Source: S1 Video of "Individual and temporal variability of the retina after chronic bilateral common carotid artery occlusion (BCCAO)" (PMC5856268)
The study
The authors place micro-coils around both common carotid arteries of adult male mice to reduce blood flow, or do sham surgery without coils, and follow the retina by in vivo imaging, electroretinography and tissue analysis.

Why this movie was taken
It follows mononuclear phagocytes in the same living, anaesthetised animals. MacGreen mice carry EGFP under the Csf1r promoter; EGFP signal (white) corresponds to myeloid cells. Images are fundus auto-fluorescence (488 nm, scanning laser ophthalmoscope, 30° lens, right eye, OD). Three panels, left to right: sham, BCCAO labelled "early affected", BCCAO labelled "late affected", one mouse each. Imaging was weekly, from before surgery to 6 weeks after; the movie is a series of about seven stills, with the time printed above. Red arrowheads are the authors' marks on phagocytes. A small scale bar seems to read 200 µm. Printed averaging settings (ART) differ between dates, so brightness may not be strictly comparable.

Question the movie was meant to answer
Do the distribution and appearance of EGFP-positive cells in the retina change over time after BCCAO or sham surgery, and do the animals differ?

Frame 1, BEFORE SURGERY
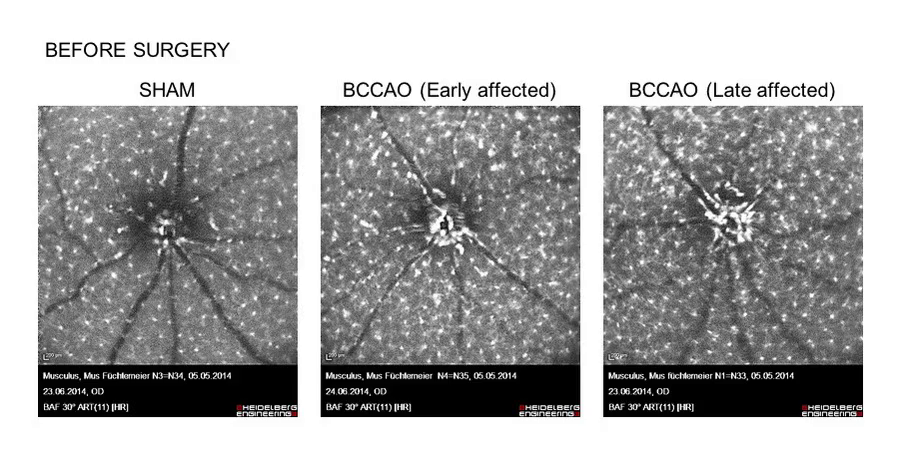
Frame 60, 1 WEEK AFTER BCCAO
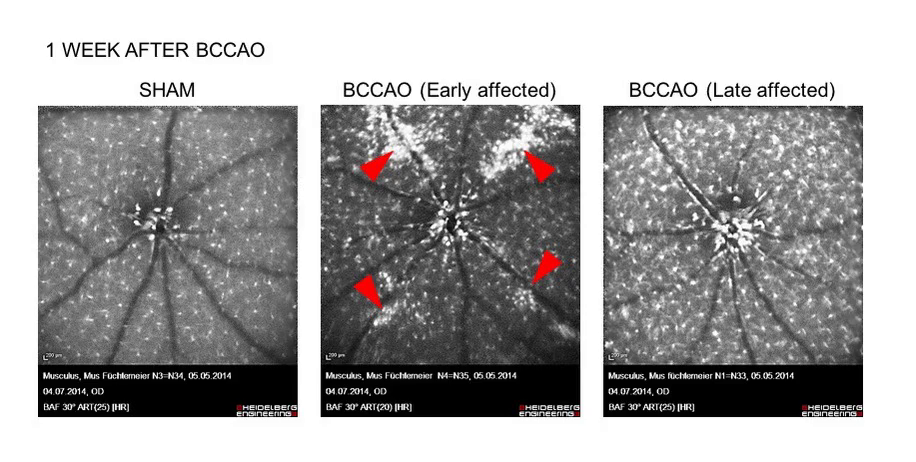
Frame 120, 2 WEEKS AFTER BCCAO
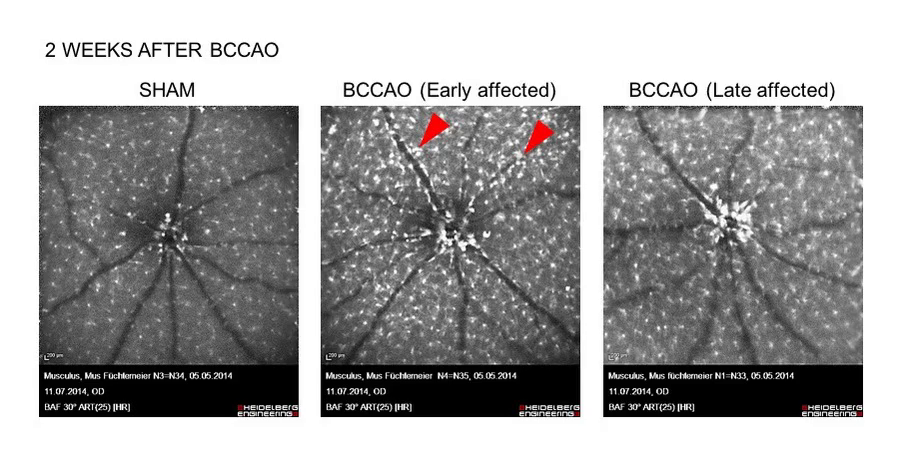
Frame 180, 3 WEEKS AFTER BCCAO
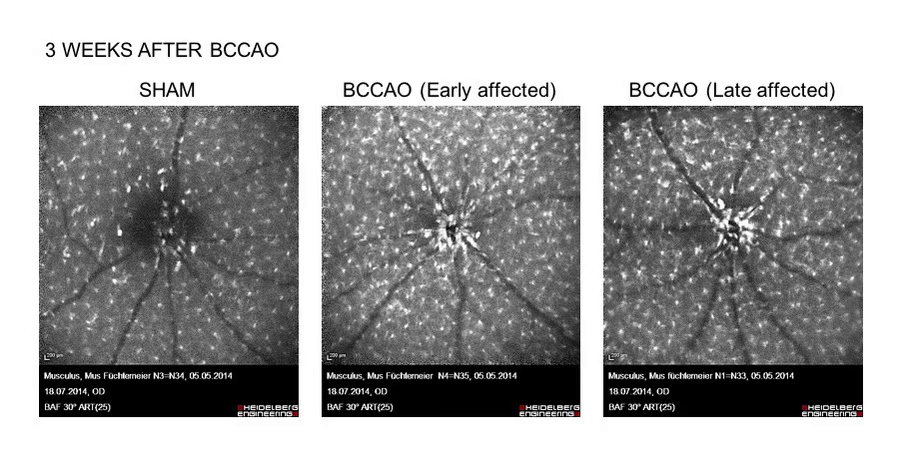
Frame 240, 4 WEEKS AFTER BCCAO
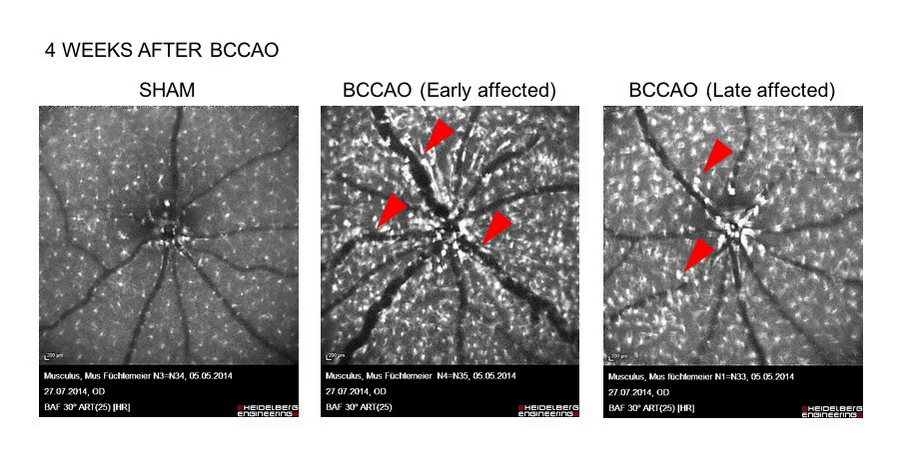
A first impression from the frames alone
The week-1 phagocyte aggregates lie along the same vessel courses that are wide and dark three weeks later. Seen: at 1 week the EGFP-positive aggregates sit in four sectors at a broadly similar distance from the disc, each on or next to the course of a major vessel (upper left, upper right, lower left, lower right). At 4 weeks these same courses carry wide, dark vessels, while the thin vessel running straight down has neither a marked aggregate nor clear widening. The match is incomplete, because the vessel on the left also widens without a large aggregate at 1 week. Established: wide vessels alternating with thin ones suggest veins and arteries, and tissue around venules is the last to receive oxygen. In human retinal hypoperfusion, ischaemic lesions can follow a perivenular pattern. Inference: the first wave may mark perivenous ischaemic patches rather than random emboli or arterial territories, so the first and second waves would share one vulnerable compartment. Watershed zones in the mid-retina, or cell entry through venules, are alternatives.

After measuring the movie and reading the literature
Early immune-cell clumps lie along retinal veins
One week after neck-artery narrowing, the immune-cell clumps in one mouse's retina sat along four of its five veins, the vessels that were swollen three weeks later, but the paper already says such cells gather around veins, and nothing here shows that oxygen shortage put them there.

The decisive test of the proposed cause, oxygen or tissue injury mapped onto the aggregates, cannot be run on this movie, and neither can replication: the pattern is seen in one of two coiled mice and not in the one sham. What follows concerns position only.

A week after carotid narrowing, the early-affected retina shows compact patches of Csf1r-EGFP cells, absent at the same threshold in the other 20 panel-stills. The vessels can be named, because the angiogram on which the authors label arteries and veins (Fig 1C) matches this eye at ten of ten vessels, to a mean of 2.3 degrees. The five wide, dark vessels at week 4 are veins; the thin one running straight down is an artery.

After registration (residual 2.7 px), seven of seven automatically detected patches lie nearer a vein than an artery, although one near the disc is ambiguous. Bright-cell fraction is higher along all five veins than along all five arteries (exact p=0.004, within one image), and rotating the vessel map worsens the fit. Four of five veins carry patches.

Several measurements cut the other way. The left vein dilates without a patch. The two upper patches dominate the signal. Among veins, patch brightness does not clearly track later widening, and one artery widened 1.88-fold, more than two of the veins. Treating the four sectors as independent, chance placement at the same radius would still give 0.03. A shared compartment for the second wave is weak: the week-4 vein excess appears only when the lumen is excluded (p=0.17 otherwise).

Because all veins dilate, matching patches to later-dilated vessels says little more than that they are perivenous, and the paper already says so: phagocytes accumulate "surrounding veins", in two phases, and veins dilate (Figs 1 and 2A). What is left is the per-vessel measurement and an untested explanation.

Perivenous ischaemia is plausible: HIF1a is raised in a week-1 section, oscillatory potentials fall early in early-affected animals, and human perivenular lesions after incomplete arterial occlusion have this geometry (PMC7973291). Cells moving along or entering through veins is equally plausible: retinal microglia seem to follow a large vein, not an artery, after branch artery occlusion (PMC9334526), and macrophages gather around occluded veins (PMC6660930). I cannot separate these. Arterial territories and a vessel-blind watershed are less likely, because artery courses at the same radius are dim.

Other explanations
1. Cell entry or migration along veins without a local ischaemic lesion. For: PMC9334526 says CX3CR1-GFP cells seem to migrate along a large vein and not a large artery after branch artery occlusion; PMC6660930 shows macrophage accumulation around occluded veins. Against: compact mid-retinal patches rather than a stream from the disc. Cell origin untested. About 40%.
2. Vessel-blind mid-retina watershed. For: five of six hand-placed patches lie 84-112 px from the disc. Against: patches are all nearer veins, artery courses at that radius are dim. About 10%.
3. Emboli or arterial territories. Against: artery courses carry the least signal. Not excluded: territory borders were not mapped. About 5%.
4. Chance or image artefact. For: one mouse, about four sectors, product chance 0.03 for four sectors, uneven illumination. Against: permutation, rotation, illumination-corrected and local-background tests. About 5%.
5. Aggregates cause later dilation of their vein. Against: the left vein dilates without one, no clear dose relation among veins, and vein dilation is general in Fig 1C.

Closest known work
PMC5856268 (source, opened) is nearest: same perivenous accumulation and vein dilation. Left as new: the per-vessel measurement in one mouse, and the untested perivenous-ischaemia idea.
PMC9334526 (opened passages): mouse branch artery occlusion; microglia seem to migrate along a large vein and not a large artery, without CCR2+ recruitment. Same vein preference; different lesion.
PMC6660930 (opened passages): mouse branch vein occlusion; perivascular macrophages nearly double along the vein at days 3-7. Different cause.
PMC7973291 (opened passages): human perivenular PAMM with presumed incomplete arterial occlusion; lesions around veins with peri-arterial sparing. Same geometry; no phagocytes.
PMC6331588 (opened passages): rat BCCAO, slight vein dilation, slow venous filling, microglia at 4 weeks; no vein mapping.
PMC12611697 (not opened, search summary only): fern-like lesions in carotid dissection.

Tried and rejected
Automatic ridge-based registration of all seven stills returned nothing; replaced by guided minimum-cost traces with affine registration. Weeks 0, 2, 3, 5 and 6 used rigidly transferred traces, so those values are less exact. My first segmentation missed the lower-right patches; the illumination-corrected one finds them. A dose relation between aggregate and dilation was tested: across all ten vessels the correlation is 0.66-0.78, but this reflects the vein-artery split; within veins it is -0.21 to 0.40, so it is not claimed. An earlier wording that arteries barely change was dropped because one widened 1.88-fold. Arterial territory and chance were considered and not favoured.

